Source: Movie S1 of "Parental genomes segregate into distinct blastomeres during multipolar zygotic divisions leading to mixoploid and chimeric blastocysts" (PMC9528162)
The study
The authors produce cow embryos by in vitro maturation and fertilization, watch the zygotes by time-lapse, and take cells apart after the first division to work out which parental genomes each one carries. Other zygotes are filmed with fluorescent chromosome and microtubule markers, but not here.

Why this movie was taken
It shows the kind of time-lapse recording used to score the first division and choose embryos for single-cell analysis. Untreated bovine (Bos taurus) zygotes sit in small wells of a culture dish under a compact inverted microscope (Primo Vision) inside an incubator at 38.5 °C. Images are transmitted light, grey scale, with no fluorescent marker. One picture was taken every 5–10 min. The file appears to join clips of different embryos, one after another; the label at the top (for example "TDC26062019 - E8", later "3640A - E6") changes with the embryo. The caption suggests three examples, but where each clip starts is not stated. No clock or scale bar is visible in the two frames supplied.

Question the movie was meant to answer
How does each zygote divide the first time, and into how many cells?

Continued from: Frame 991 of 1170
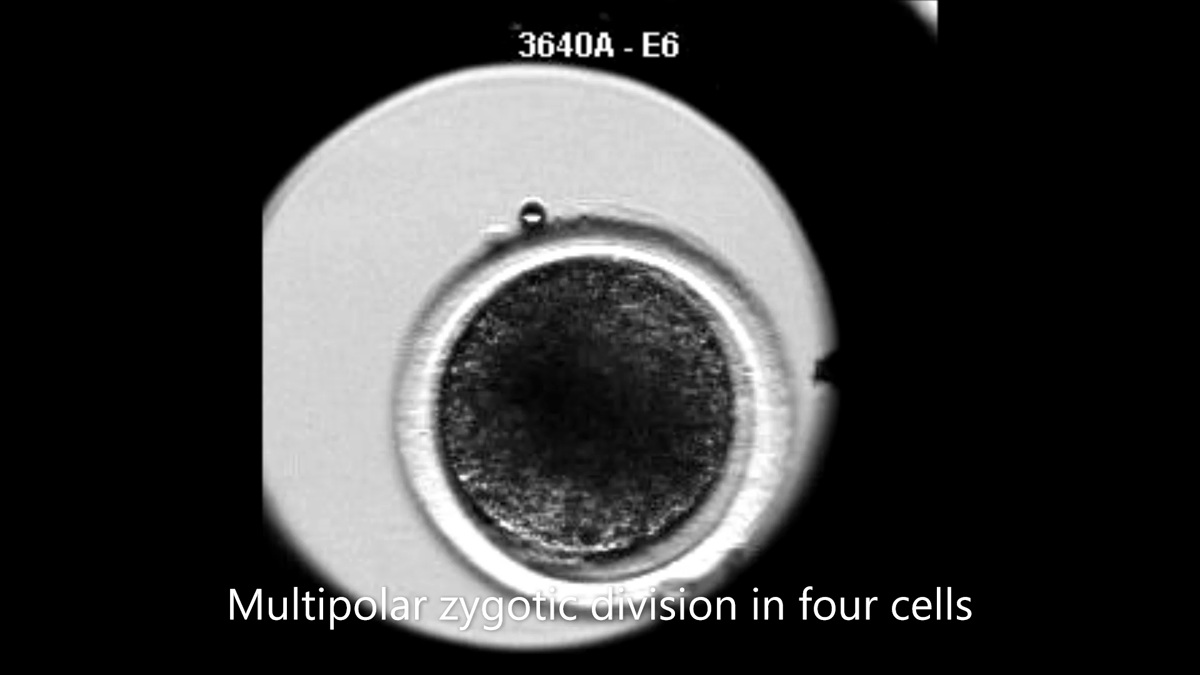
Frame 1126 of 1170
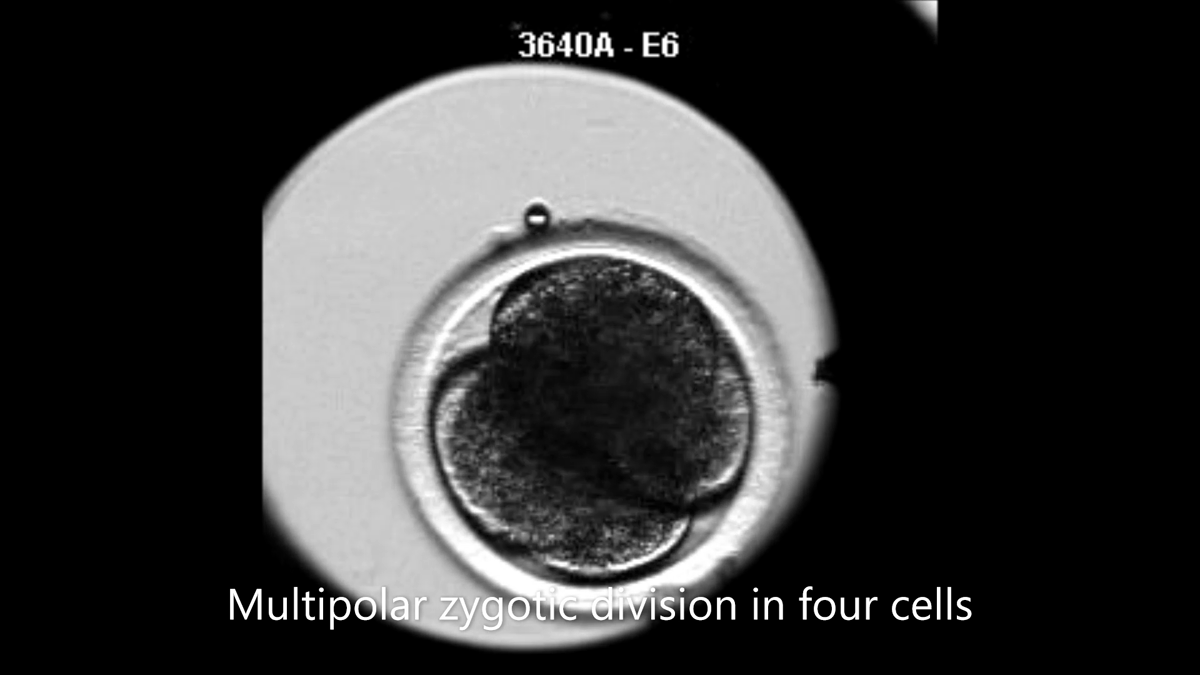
The zygote cleaves after a long, quiet single-cell phase, through several clefts opened one after another. Beforehand its cortex stays smooth, while the lipid-rich core slowly shifts a little toward the perivitelline crescent, through transport or a slow turn of the cell. Because this zygote stayed evenly round almost until cleavage, the flattened flank of the three-cell embryo was not a general warning of multipolar division.

The first sign is a flank opposite the crescent that draws away from the zona and within one exposure becomes a cleft. A second and third notch then appear on either side of the end farthest from the small refractile bubble outside the zona, marking off a small terminal lobe. A fourth cleft opens last, near the bubble, and becomes the deepest. All four sites have shown within about five exposures of the first, roughly 25–50 min, too short for two successive divisions. This supports direct cleavage into four, although not every site is visible at once.

The lobes then swell into the former crescent and hide some clefts. The first returns as a curved border between the lobe nearest the bubble and its neighbour, and the terminal lobe's notch fades and returns. Actomyosin rings are probably still closing as daughters round up.

Four furrows would fit one four-poled spindle or two separate spindles, one per parental genome. Lipid hides the spindles, any remaining bridges and the genomes.

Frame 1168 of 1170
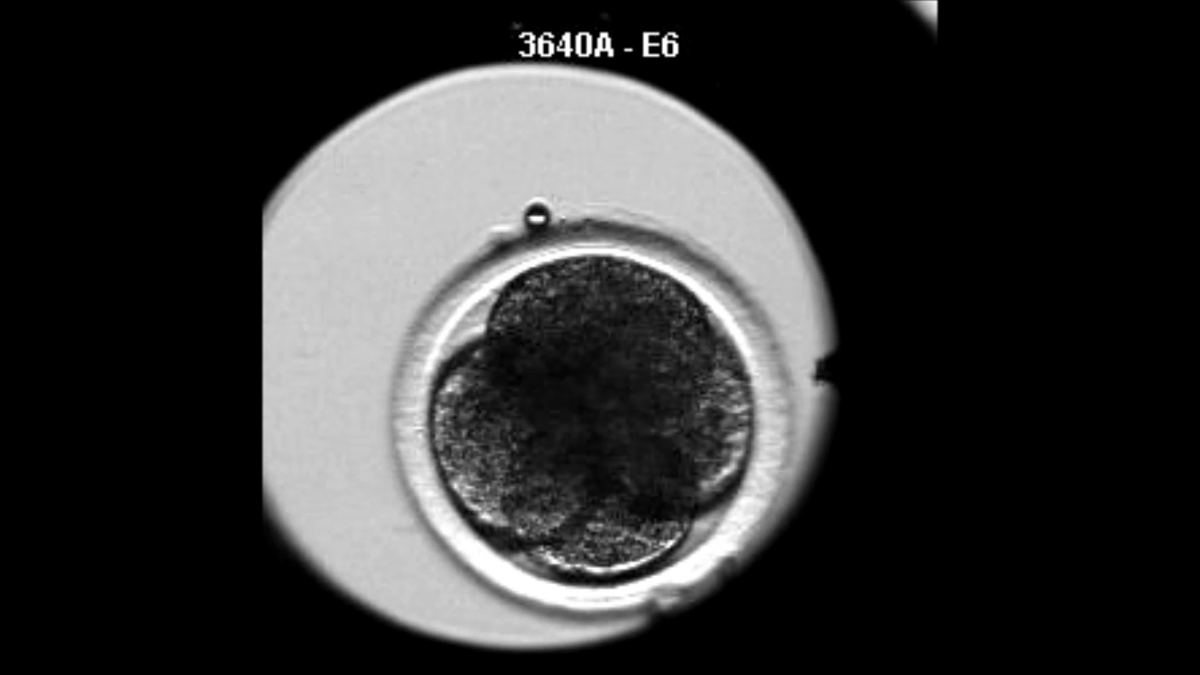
The embryo settles into four lobes, so the visible count supports the authors' four-cell class. The notch that sets off the small terminal lobe, at the end of the embryo farthest from the bubble outside the zona, deepens over the first few exposures and a dark border reaches inward from it. The four-lobed outline then persists.

This is probably not a new furrow. A notch at the same place had opened among the first clefts and was then partly hidden as the neighbouring lobe spread, so rounding daughters are most likely pulling apart and exposing an existing boundary, while that furrow may still be finishing. A second mitosis is very unlikely so soon after cleavage. The furrows began one after another but close together in time, which fits either a four-poled spindle or two spindles acting side by side.

The oblique dark line I saw earlier fades into a dark zone where the terminal lobe and its neighbour seem to overlap, so it may partly have been cell overlap. The lobes look unequal, but depth hides their true volumes, and lipid still conceals any bridges, nuclei and parental genomes.

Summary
Each bovine zygote must share two parental genomes among its first blastomeres. In animal cells generally, the spindle sets where actomyosin furrows cut, so blastomere number is an indirect readout of spindle geometry. No clock is shown, but each picture is held for three frames; at one picture per 5–10 min, 100 frames are roughly 3–5.5 h if none were left out.

The first zygote stays round to about frame 251, elongates, and is deeply cleft into two similar blastomeres by frame 259. These stay undivided to frame 454.

The second (from frame 455) starts flattened, rounds up, flattens again on one flank to about frame 597, and regains a smooth, slightly oval shape by about frame 620. Three clefts open in turn between frames 677 and 687, and three bounded blastomeres are clear by frame 778.

The third (from frame 779) stays evenly round while its organelles jostle around a stable lipid-rich core. Clefts open one after another at four sites between frames 1089 and 1103, and four lobes are clear by about frame 1139 and persist to frame 1168.

No interior pattern reliably foretold the outcome. Lipid hid pronuclei, spindles and chromosomes throughout.

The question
The movie answers the question well for all three embryos. The first zygote cleaves directly into two cells (frames 251–259). The second cleaves directly into three (frames 677–687): its outline is two-lobed for a single exposure, but no stable two-cell stage exists. The third cleaves directly into four (frames 1089–1103), though some clefts are later hidden by spreading lobes, so its count is a little less secure. In both multipolar examples the furrows are staggered over about 15–50 min, much too quick for two complete cycles. The movie does not show spindle poles, completed abscission or the parental genomes each blastomere received. Three chosen examples give no frequencies; in another time-lapse study 19% of 313 cleaved bovine zygotes divided directly into three or more cells without another abnormality (PMC10036495).

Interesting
1. The three-cell zygote has a flattened flank and corner at the start and again around frames 571–601, yet is smooth for about 20 exposures before cleaving; the four-cell zygote never flattens until its first furrow. Uneven cortical tension or a zona attachment could cause this, perhaps as a mild form of the membrane ruffling described in cattle (PMC10036495). I am confident in the shape change, but doubt it predicts multipolarity. Blind scoring of many zygotes, plus live actin and myosin imaging, would test this.

2. Furrows start one after another in both multipolar zygotes, and the lobes look unequal. One spindle with extra poles could do this if the poles lie at different distances from the cortex. Two separate spindles, one per parental genome, could also do it: cattle zygotes can build them far apart (PMC8563290), and in one of this study's fluorescent zygotes two separated spindles preceded a four-cell cleavage. Confidence is high for the stagger, low for its cause. Three-dimensional imaging of membrane, microtubules and chromosomes would distinguish these and show whether small blastomeres lack nuclei; in other bovine embryos with multipolar division, anuclear blastomeres were smaller (PMC10036495).

3. Lipid-rich cytoplasm withdraws from parts of the cortex after two-cell cleavage, leaving one sister with a clear pocket that grows until about frame 373 and then holds. The sisters could inherit organelles unequally, though a bleb could look similar. Confidence is moderate for redistribution, low for unequal inheritance. Lipid and mitochondrial dyes, measured per blastomere, with brief microtubule or actin inhibition, would test both inheritance and mechanism.

